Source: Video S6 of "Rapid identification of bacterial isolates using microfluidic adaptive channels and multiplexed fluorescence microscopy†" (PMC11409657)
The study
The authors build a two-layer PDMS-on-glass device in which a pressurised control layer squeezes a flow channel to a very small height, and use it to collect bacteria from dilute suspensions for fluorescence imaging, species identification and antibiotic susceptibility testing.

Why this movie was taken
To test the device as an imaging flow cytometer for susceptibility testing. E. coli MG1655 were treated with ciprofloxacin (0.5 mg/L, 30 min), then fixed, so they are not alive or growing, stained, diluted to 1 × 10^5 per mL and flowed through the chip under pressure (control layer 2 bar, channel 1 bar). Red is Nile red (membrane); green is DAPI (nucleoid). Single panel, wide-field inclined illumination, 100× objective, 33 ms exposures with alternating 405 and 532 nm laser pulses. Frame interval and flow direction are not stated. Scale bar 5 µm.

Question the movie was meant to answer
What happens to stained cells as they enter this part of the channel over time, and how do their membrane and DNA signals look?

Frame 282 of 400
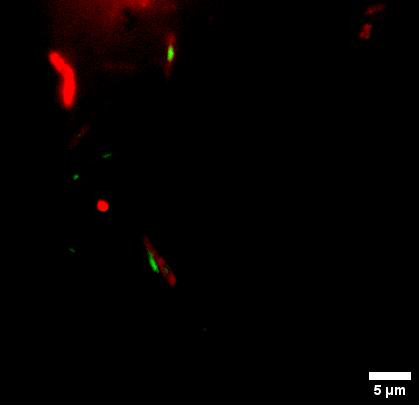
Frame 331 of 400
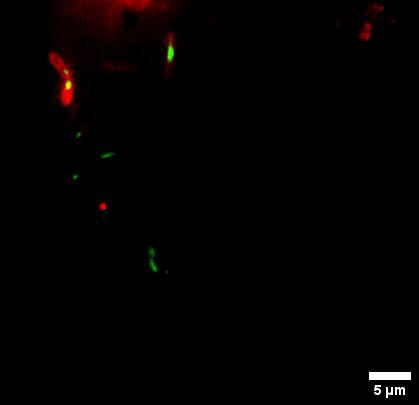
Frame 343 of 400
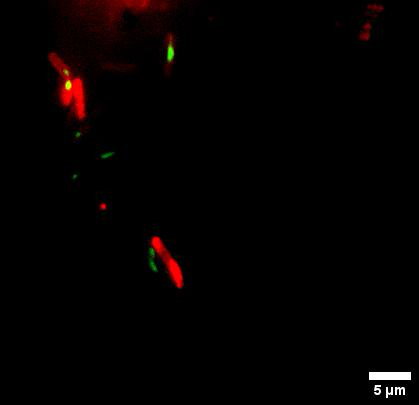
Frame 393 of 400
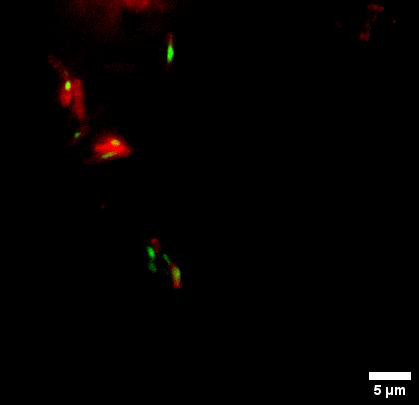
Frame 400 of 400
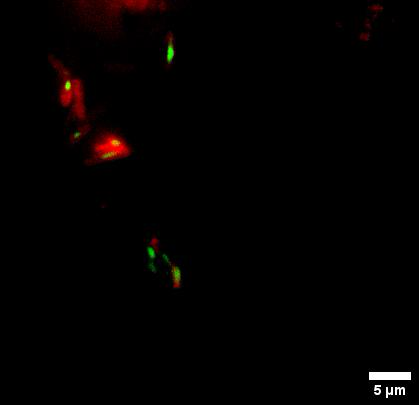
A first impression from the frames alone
A faded envelope seems to regain Nile red after a bright cell lands on it. Seen: the first cell's envelope had dropped out of view by about frame 260, leaving its nucleoid. After a bright cell lands against it, Nile red rises and spreads (about 376-392). By frames 388-400 a faint streak also runs along the first cell's own axis, ending about where its lower pole lay after the rotation at frame 114. My notes treated the rise only as group spread. Known: Nile red binds lipid reversibly and can exchange between lipid phases. Inference: dye may pass from the newcomer into a depleted neighbour, so fading would be partly reversible dye loss or bleached dye being replaced. Slow tilt of the newcomer, a hidden cell coming into focus, or lipid spreading could look similar.

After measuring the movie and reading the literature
Faded bacteria glow again beside one bright arrival
After one unusually bright cell lodged among dead, dye-stained E. coli, two neighbours whose membrane dye had faded slowly glowed again at their old positions over about two seconds; loosely bound dye spreading from the newcomer could explain it, but four other arrivals beside faded cells gave no such gain and a hidden extra body is not excluded.

These E. coli are fixed, so nothing here is growth or active membrane exchange. Arriving cells are bright in Nile red and fade under a strong laser. The question was whether a faded envelope regains dye after a bright cell lands on it.

First, what counts against a general claim. This was seen once: one arrival, at frame 371, with two faded neighbours. At four other arrivals beside faded neighbours (282, 332, 343, 354) there was no slow gain, only changes of about one or two grey levels. The one other movie with clear conditions, s003, gave no hits with a detector that does find the main event. The tests that would identify dye transfer (covalent stain, unstained neighbours, focus stack, raw data) cannot be run here.

The return of red itself is real. At the first cell's lower pole it had been zero since about frame 331, then rose from 0.1 to 23 grey levels between frames 376-380 and 396-400. The streak has about the old cell's width and, away from the newcomer, lies within one or two pixels of its old axis; its end falls a little short of the old pole. Positions nearer the pole brighten later, from frame 381 to 395. At the same distance below or to the right of the newcomer there is almost no light, though there is haze above and to the left.

The fourth cell also brightens about fourfold, as a separate rod beyond a dimmer gap, although the gain correlates only weakly with its earlier image. The newcomer itself brightens about 2.5-fold in red without a rise in DNA signal, unlike the other single arrivals. Well-stained cells nearby keep fading, so general exposure and focus did not change.

The cause is untested. Loosely held Nile red from an unusually dye-rich or leaky newcomer is my leading account, at about 40%. In fixed E. coli Nile red does bind only transiently and is replaced from buffer, but a donor should dim, so an extra step is needed. A hidden or tilting body coming into focus is close behind, at about 35%: it explains the brightening and the single occurrence, but must coincide with two old cell positions. Glow lifting clipped residual envelopes into view is possible; earlier bright arrivals produced only small, immediate lifts.

The source paper does not report it: Fig. 7C stops far earlier, and the text and supplement do not discuss dye exchange. The wider suggestion that fading is partly reversible dye loss is not shown. At most, one dye-rich arrival may disturb membrane readings of two neighbours.

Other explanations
(1) A hidden, tilting or second body coming into focus over the group (about 35%). For: newcomer is wedge-shaped, expands up and left and brightens alone among arrivals; clipping would hide defocused DNA; explains why it happened once. Against: must put a ridge near c1's old axis and a separate rod at c4; no new nucleoid; bright-core centroid moves only about 1 px.
(2) Newcomer glow lifting clipped residual envelopes above black, or light scattered by neighbours (about 18%). For: blacks are clipped; newcomer and c4 rise by comparable factors (2.5x, ~4x); arrivals at 282, 332 and 343 gave an immediate ~1-2 grey lift. Against: that lift was immediate, small and flat, not slow; fitted c1 residual at frame 395 is ~0.3 grey with offset 1.8, though the same fit failed (negative offset) for 4 of 5 regions; the streak doubles from 388 to 400 while newcomer summed red barely changes, but that is saturated.
(3) Local illumination or height change (under 5%): 343L, close to c4, keeps fading.
(4) Codec artefact alone (under 5%): progressive over ~20 frames.

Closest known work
Nearest: PMC6170473 (opened, passages): Nile red and similar labels bind transiently (~20-50 ms) to the envelope of FIXED E. coli and bleached labels are replaced from buffer. Same: organism, fixation, dye, replacement of bleached dye. Different: free dye in the imaging buffer, permeabilised cells. What would be new is only that the source is a neighbouring cell, and that is untested here.
PMC8651516 (opened, passages): exchangeable Nile-red-based NR4A avoids bleaching loss in model and live-cell membranes with exchangeable dye.
PMC5699187 (opened, passages): lipophilic dyes reach recipient cells without vesicles, carried by proteins and lipoproteins; not bacteria.
PMC3721248, PMC3325183 (openings only): contact-dependent outer-membrane transfer in Myxococcus, a different, living system.

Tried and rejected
Global gain, exposure or focus change: rejected. Symmetric blur of newcomer: does not give the streak or c4, though the fit is poor. General transfer on contact: not supported, 0 of 4. Jumps in the same table at 108-c1 (c1 rotates at 114) and 259/261-c5 (next arrival at about 271 lands in the outline) are not gains. Earlier contact at 108-113: c1 summed red 15-17k before, 13.3k at 114 or 15-20k in a band including c3; no clear gain, no clean test. c3 showed no gain (0.1 -> 0.3) at 371, 18 px away, but its nucleoid signal vanishes at 372, so it may have left. Black-offset fits failed for 4 of 5 regions.

